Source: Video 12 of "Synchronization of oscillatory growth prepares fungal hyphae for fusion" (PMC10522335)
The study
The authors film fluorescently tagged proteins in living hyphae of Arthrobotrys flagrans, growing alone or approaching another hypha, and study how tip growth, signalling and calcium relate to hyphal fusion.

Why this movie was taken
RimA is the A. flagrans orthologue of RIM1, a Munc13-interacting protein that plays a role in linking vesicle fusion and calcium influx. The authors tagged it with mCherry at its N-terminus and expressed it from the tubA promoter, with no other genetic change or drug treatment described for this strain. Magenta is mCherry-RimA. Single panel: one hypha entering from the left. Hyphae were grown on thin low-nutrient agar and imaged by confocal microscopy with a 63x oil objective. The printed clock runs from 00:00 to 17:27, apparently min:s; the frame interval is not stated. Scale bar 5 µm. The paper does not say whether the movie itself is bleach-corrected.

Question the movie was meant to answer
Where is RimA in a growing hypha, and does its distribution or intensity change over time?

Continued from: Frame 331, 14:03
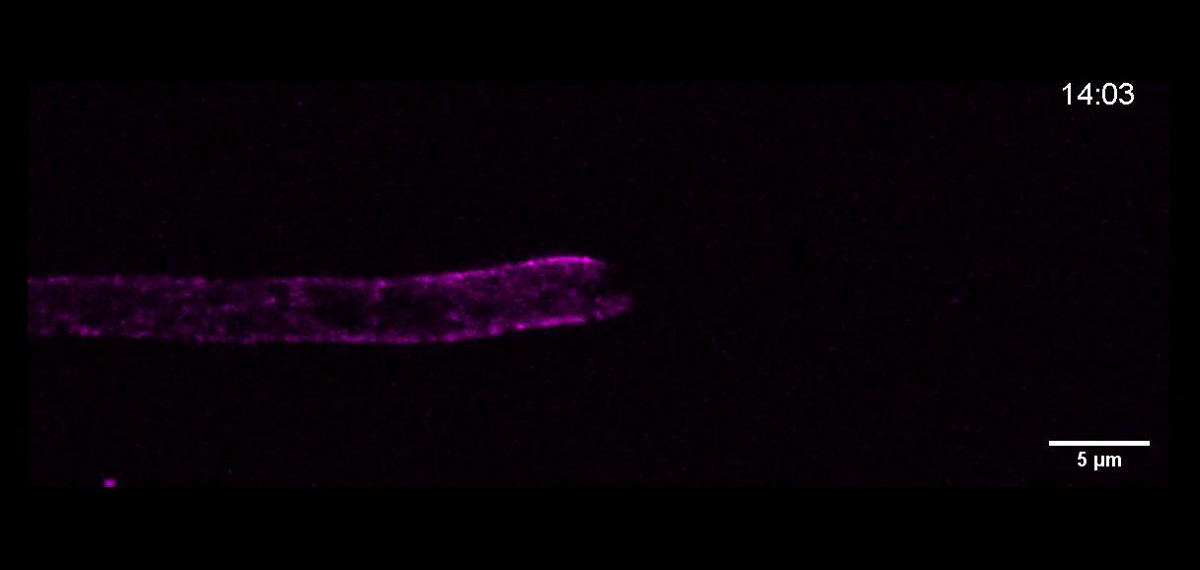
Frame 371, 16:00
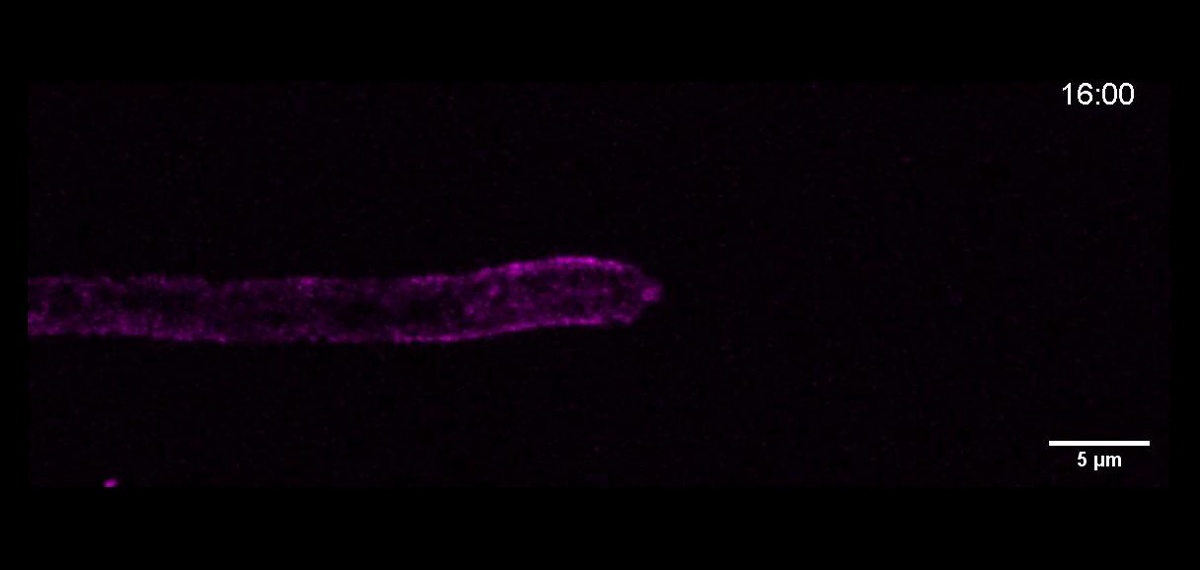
The hypha keeps extending on a straightened axis: the front few micrometres now run within about 2° of its original direction, so it has undone the earlier turn and grows parallel to its old path. The apex advanced about 1.6 µm in 117 s (roughly 0.8 µm per minute). The apex also moved back sideways by about 0.5 µm: by 14:33 RimA outlined more of the dome beside the earlier lobe, so part of the apparent jump at 14:03 was a gap in labelling, but the flanks behind the dome kept their new direction.

RimA at the tip went through another full change. The weak lobe became a small ragged arc, then a continuous crescent on a blunt dome at 15:02, a dense tilted cap at 15:31, and now a compact projecting spot. A cap also preceded a spot at 13:05–13:34, so exocytosis may narrow from a broad patch to a focused site. The last two growth steps look slightly shorter, despite strong apical RimA, but the difference is close to measurement error.

Both collar fronts moved up by about 1 µm, with small patches ahead, consistent with RimA being added at the shoulders piecemeal.

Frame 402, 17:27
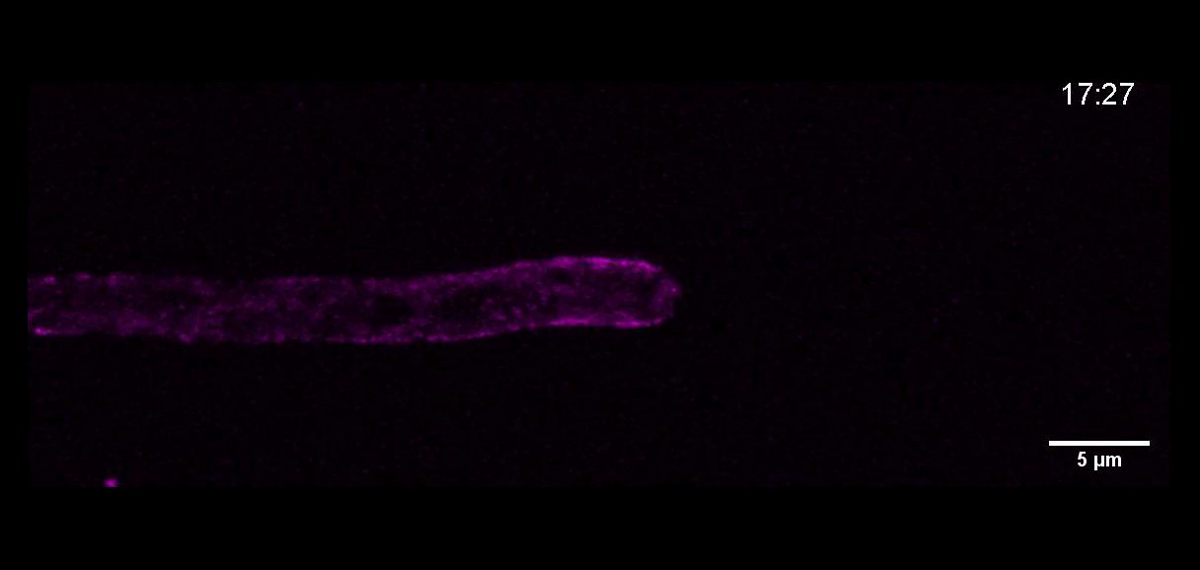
The hypha ends the movie still extending, with RimA at its apex passing through one more change. The tip advanced about 0.9 µm in 87 s (roughly 0.6 µm per minute), slightly less than usual but within measurement error. Within 29 s the compact spot gave way to a thin, broken arc around a blunt dome. RimA then formed a rounded patch near the apical membrane and is now a broader crescent. Vesicles probably regathered and began fusing over a wider area, so the cap-to-spot narrowing does not simply run one way.

Both collars have nearly reached the crescent, their fronts advancing further than the tip. Summed over the movie, the tip grew about 12.5 µm, so the dense collar now lies entirely on cortex built since the start. The cortex that first carried it has faded to the level of the oldest cortex in view, a greater loss than the general dimming, which roughly halved the collar itself. RimA therefore probably holds its place by turnover: a persistent collar that tracks growth, and an apical pool that repeatedly rises and falls. The cytoplasm keeps pace too. A RimA-richer front zone has stayed with the collar, and behind it a large dark body, probably a vacuole or nucleus, has followed the tip at about 11 µm throughout, so the cell contents move up as the tip advances. RimA's link to calcium remains untested here.

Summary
Hyphae extend by fusing secretory vesicles at the apex. RimA, by analogy with animal RIM, may help couple that fusion to calcium entry. Here one hypha extended about 12.5 µm in 17.5 min (roughly 0.7 µm per minute) with no clear pause. RimA formed two cortical pools. A dense but patchy collar on both flanks, from about 2 to 8 µm behind the apex, tracked the tip. By 17:27 it lay on cortex built since 00:00, while its original site had faded to the level of the oldest cortex, so RimA was probably added near the shoulders and lost behind. A RimA-richer front cytoplasm and a large dark body about 11 µm back (probably a vacuole or nucleus) moved forward with the tip.

The apical pool was unstable. Relative to the collar it was strongest at 01:27, 02:54, 03:52–04:21, 06:47–07:45, 08:43, 13:05–13:34 and 15:02–16:00, and weakened between, most at 10:11 and 12:07. Vesicle batches arriving and fusing could explain this, but neither vesicles nor fusion was seen. The dome leaned to one flank by 05:49, the front turned by about 11° by 08:43, and from about 12:30 it bent back, so that after 14:30 it ran nearly parallel to its first direction, leaving a shallow S-bend.

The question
RimA is concentrated at the cortex of the front few micrometres, in a flank collar and a variable apical patch, with fainter protein in the cytoplasm. Its distribution clearly changes: the collar moves with the tip (compare 00:00 with 17:27), and the apex shows a crescent at 02:54, a cap at 07:16 and a compact spot at 11:38.

Apical intensity rises and falls about twofold relative to the collar. The collar itself dims smoothly, departing only about 2% from its trend against 18% for the apex, so bleaching or a whole-cell focus shift cannot explain the apical changes; a tilt of the dome alone could contribute. Collar, oldest cortex and cytoplasm all lost roughly 40–50% by 17:27, as bleaching would produce. Peaks are about 1–3 min apart with no detectable regular period, and samples 29 s apart could miss faster cycles. The movie does not test calcium or RimA's function.

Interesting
1. Growth continued when apical RimA was low (08:14, 10:11) and was no slower after low than after high apical RimA. Strong apical RimA may be unnecessary at each moment, or stored vesicles may buffer supply. I am moderately confident, because RimA itself outlines the tip. In *Botrytis*, labelled secretory vesicles form either a pulsing Spitzenkörper or a non-pulsing crescent in different hyphae (PMC12704382); RimA here passes between spot, cap and crescent within one hypha. Faster volumetric imaging with a vesicle marker, a calcium reporter and an independent membrane outline, plus a *rimA* deletion, would test the link.

2. The collar probably renews at the front, and its two flanks change partly independently. It resembles the endocytic coronin collar of *Neurospora*, which is 8–9 µm long and keeps its distance from the tip but leaves about 4 µm of apex clear (PMC3365027), whereas RimA reaches further forward. It is not just the pattern of secretory cargo: the chitin synthase ChsB, in another movie of this study, is densest at the apex and shows no such flank collar. Replacement is well supported, the mechanism is not. FRAP, photoconversion and co-imaging with an actin-patch marker would help; natively expressed RimA would check for effects of the *tubA* promoter.

3. The collar stopped 2.5–3 µm short of the apex at 07:16 on the side toward which the tip then turned sharply, but the dome already leaned that way at 05:49, so this gap did not start the turn. Asymmetric RimA might accompany or follow steering. Confidence is low: similar gaps came and went without a turn. Many spontaneous turns, or induced ones, should be scored alongside a Spitzenkörper marker.

